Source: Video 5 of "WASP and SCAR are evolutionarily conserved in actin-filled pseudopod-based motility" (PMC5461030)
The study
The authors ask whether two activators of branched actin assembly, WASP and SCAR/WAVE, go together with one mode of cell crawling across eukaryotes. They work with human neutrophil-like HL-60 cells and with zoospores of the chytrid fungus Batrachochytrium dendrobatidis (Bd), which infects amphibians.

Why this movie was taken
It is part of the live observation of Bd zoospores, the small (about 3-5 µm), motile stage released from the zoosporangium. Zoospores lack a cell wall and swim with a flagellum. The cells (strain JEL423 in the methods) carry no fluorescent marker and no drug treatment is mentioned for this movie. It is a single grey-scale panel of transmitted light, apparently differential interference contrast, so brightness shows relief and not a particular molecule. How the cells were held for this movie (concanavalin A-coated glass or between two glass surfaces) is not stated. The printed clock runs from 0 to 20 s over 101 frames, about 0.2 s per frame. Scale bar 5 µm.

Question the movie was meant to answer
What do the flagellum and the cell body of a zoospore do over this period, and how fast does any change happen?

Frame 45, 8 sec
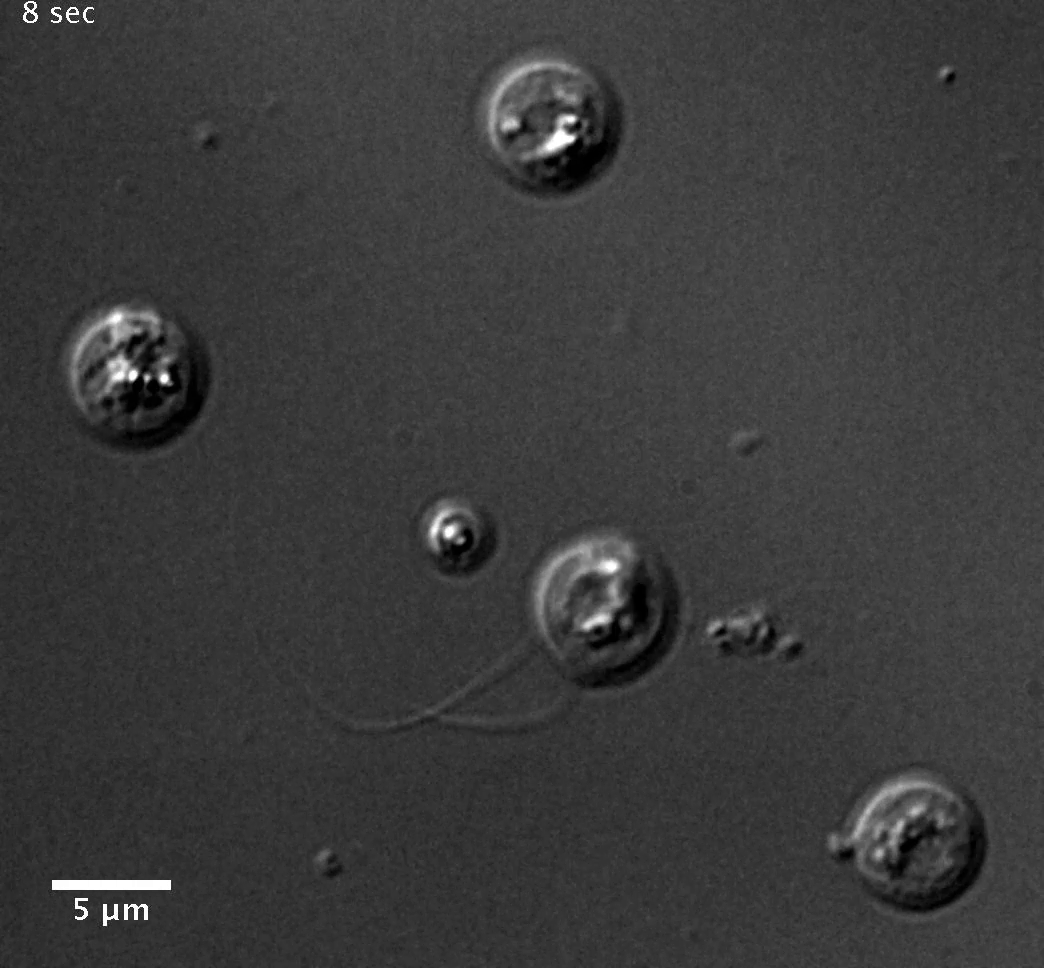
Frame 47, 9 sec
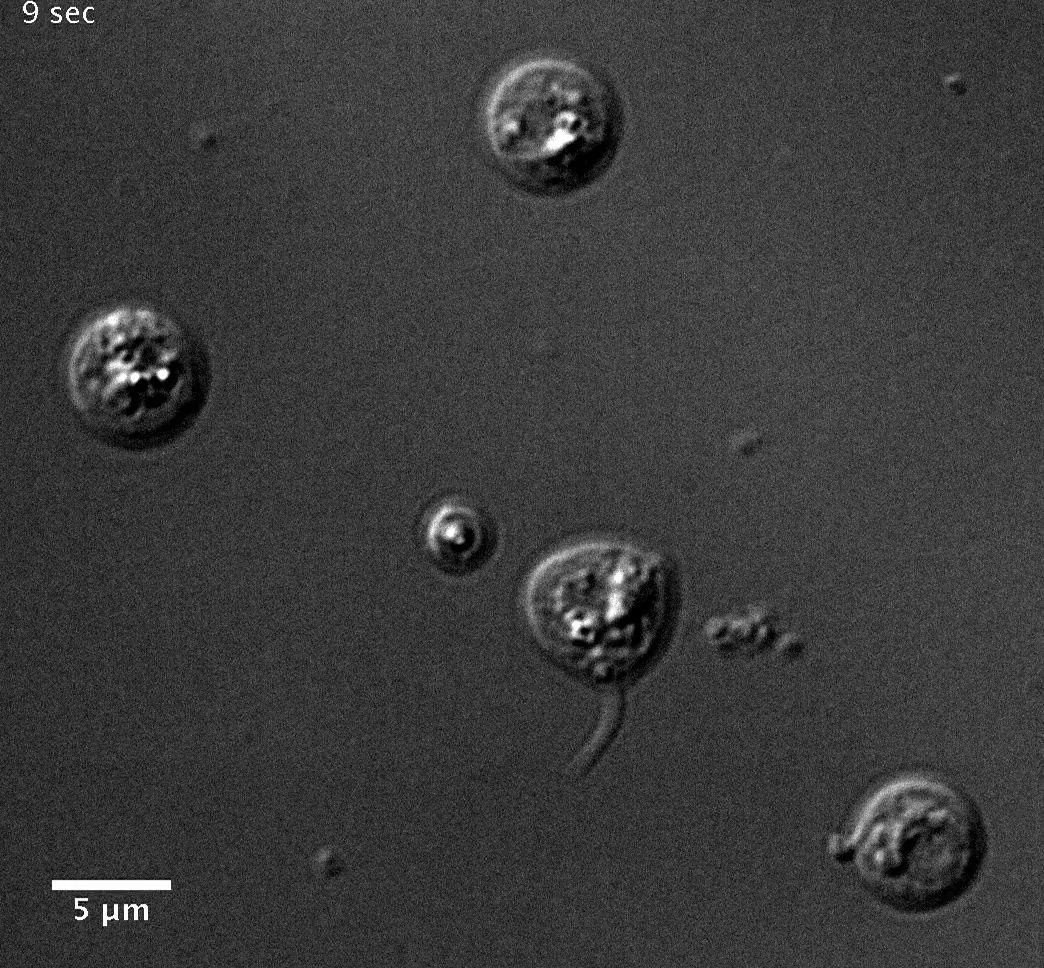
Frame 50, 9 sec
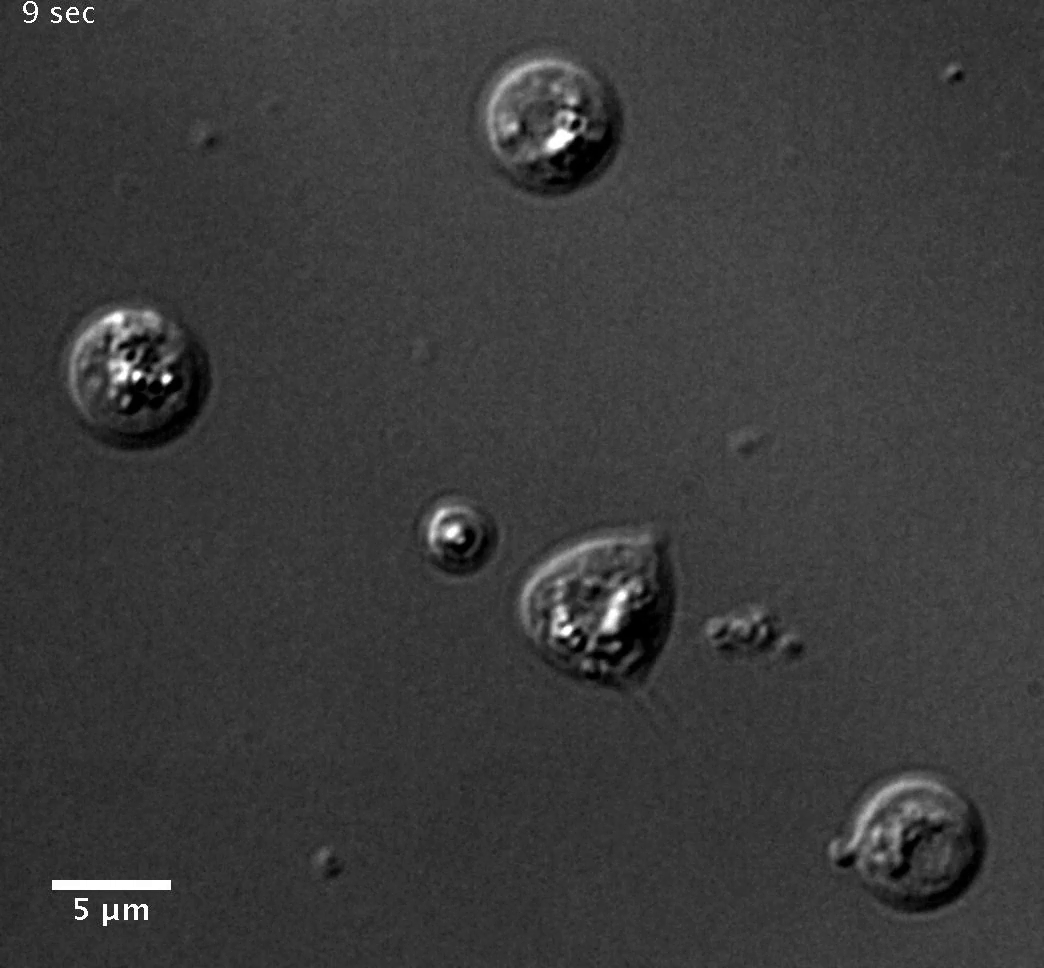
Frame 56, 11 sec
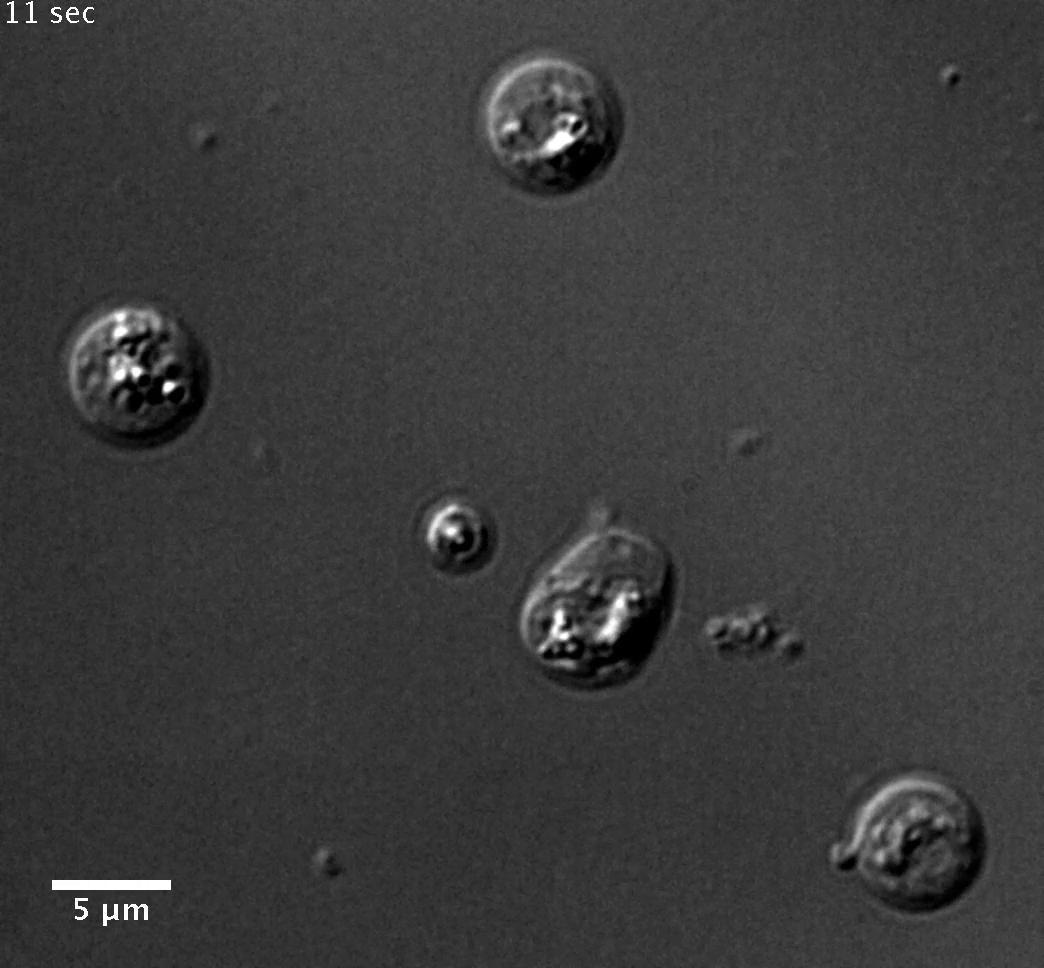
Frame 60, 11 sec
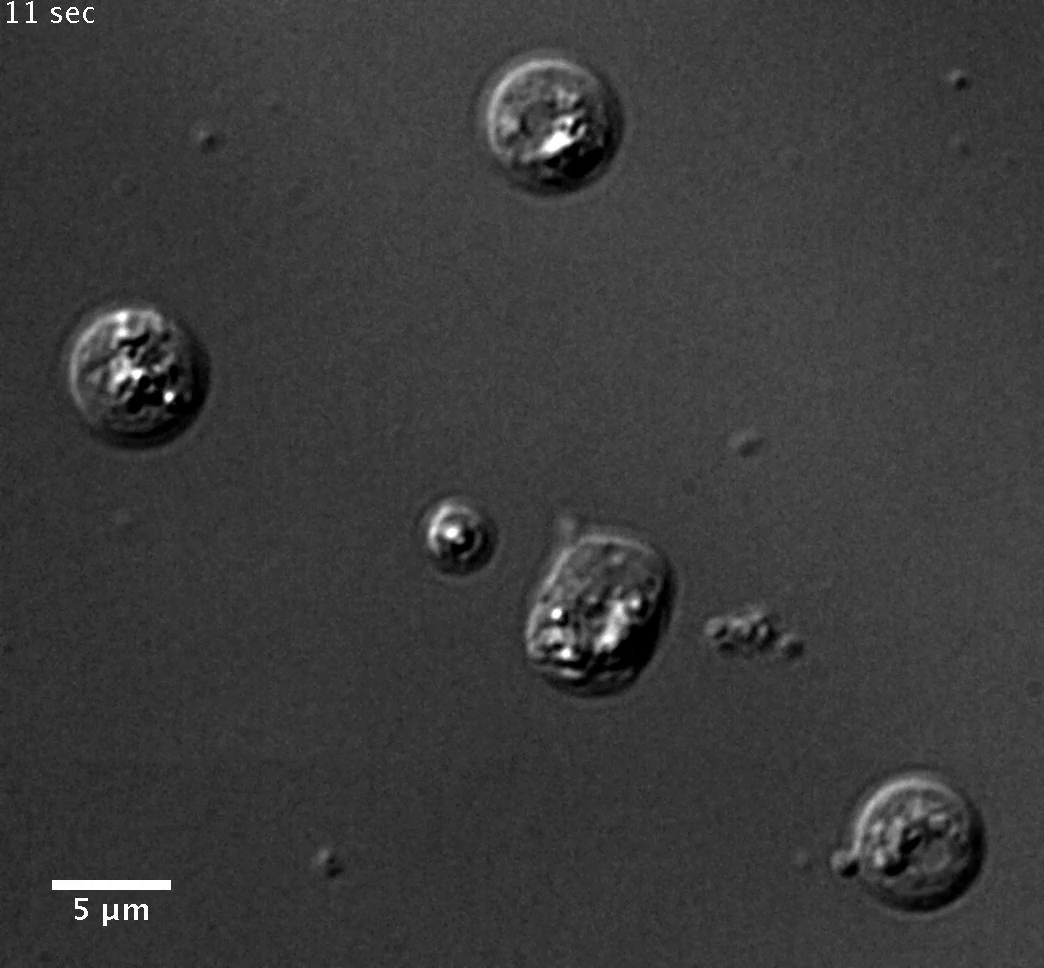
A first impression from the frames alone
An idle flagellum is taken into the body in about 2 s, losing most of its external length between two or three frames. Seen: about 16 µm of still flagellum at frame 43, a short stub at frame 46, and none traceable by about frames 56-57, with no detached piece. Established: subunit-by-subunit axoneme disassembly is orders of magnitude slower. Inference: a largely intact axoneme is translocated inward, and the peak rate (tens of µm/s) is so high that stored elastic energy, contraction or residual dynein sliding are better candidates than ordinary cargo transport. The fast-then-slow course looks like release of stored energy followed by resistance.

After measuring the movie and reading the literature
Fungal swimming cell pulls in its tail
In one filmed cell, a swimming spore of the frog-killing fungus draws its 16-micrometre tail into its body within about a second or two, as the source paper already says.

In the single flagellated cell of this movie (1 of 1, one event) the flagellum is really taken in. It lies still at 16.0-16.2 µm in frames 41-44; only 4.9 µm is outside in frame 46, then 3.8, 3.3 and 2.6 µm in frames 47-49, and nothing can be traced after about frame 52. No detached piece appears in difference images of the field. Frame 45 is a double image containing an intermediate of about 10.5 µm, so an exact peak speed cannot be had. The printed clock gives 0.2 s per frame and the supplement's caption 0.1 s: the fast phase is about 28 or 56 µm/s and the whole event about 1.6 or 0.8 s.

What is seen fits inward sliding with coiling. The exit point sweeps about 80 degrees counter-clockwise by automatic detection (my earlier hand-picked 98 was too large). That is about 4 µm of arc for 16 µm lost, so winding by rigid rotation of the body cannot account for it. Granules in the same cell turn the other way, about 22 degrees over frames 46-50, while three neighbours do not. This is a lead from one cell: the fit is poor during the jump itself, reverses at the next step, and could include rolling in depth. The body is deformed at once and a corner travels on round the outline.

What is untested: the axoneme inside the body is not resolved, and there is no label, inhibitor or fast 3D imaging. So 'largely intact axoneme moved inward' is a well-supported inference, whereas stored elastic energy, contraction, dynein sliding and later resistance are not tested at all. The slow tail may partly be a stub tilting out of focus. Video 4 shows flagella leaving and re-entering focus within seconds; here the tail does not come back in 48 frames.

No retraction was recognised in 6 flagellated cells of Videos 3 and 4, in sampled frames that could miss one. The paper therefore shows one case on film.

The source paper states the finding: 'coiling the entire axoneme into the cell body in <1 s (Video 5)'. Its Figs 5, 6, 7 and S4 show no retraction series. Coiled internalised cilia in Rhizoclosmatium and lash-around retraction in Spizellomyces are also in print. What remains new is small: a length-time course, the sweep, the counter-drift, and the disagreement of clock and caption.

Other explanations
1) Shed: no fragment in difference images and a shortening stub stays attached; about 0.02. 2) Tilted out of focus: happens in Video 4 and may affect frames 49-52, but here the tail does not return in about 48 frames and the body stays deformed; about 0.04 as the whole explanation. 3) Wrapped round the outside by rotation of the body: the sweep supplies about 4 of 16 µm and granules turn the opposite way, so rigid winding fails; external wrapping without body rotation is not strictly excluded; about 0.04. 4) Subunit-by-subunit disassembly: far too slow by established knowledge; chytrid retraction and axoneme degradation take about 2 h in Rhizoclosmatium; <0.01. 5) Splice or dropped frames: neighbours and debris stay continuous; <0.02.

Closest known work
Nearest is the source paper itself, PMC5461030 (opened, passages): same movie, same claim, speed and coiling stated. Left as new: only a length-time course, the exit-point sweep, the opposite drift of granules, and the mismatch of clock and caption. PMC12659703 (opened, passages): Rhizoclosmatium retracts cilia, with the complex coiled inside as the axoneme frays, retraction plus degradation about 2 h; other species, no fast kinetics in the passages read. PMC7213984 (opened, passages): Spizellomyces cilium retracts 'by a lash-around mechanism' (Koch 1968). PMC8887899 (opened, passages): internalised flagellum degraded at least partly by the proteasome. Not opened: Venard et al. 2020 (PMC7944584, not in the open collection) and Koch 1968, the most direct precedents.

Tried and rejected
Frame 45 as a blend of 44 and 46: R2 0.72 against 0.87-0.92 in control frames, so an intermediate position is needed. First body segmentation merged flagellum and neighbour; discarded. Hand-picked exit points at frames 50-51 (305-311 deg) were not reproduced: automatic rings give 294-298, with one of three rings failing at 51; the sweep was reduced from 98 to about 80 deg. Contour corner before frame 49 mostly sits on the search limit; not used. Interior polar correlation across 44-46 too weak (0.26; best angle even counter-clockwise +60), not used. Granule rotation fit at 44 and 45 explains little (R2 0.03, 0.15), so 46-49 (R2 0.66-0.87) carry it; it reverses to +2.5 at step 50, and later single steps in the same cell reach 4.8 deg, so one step alone is not significant.

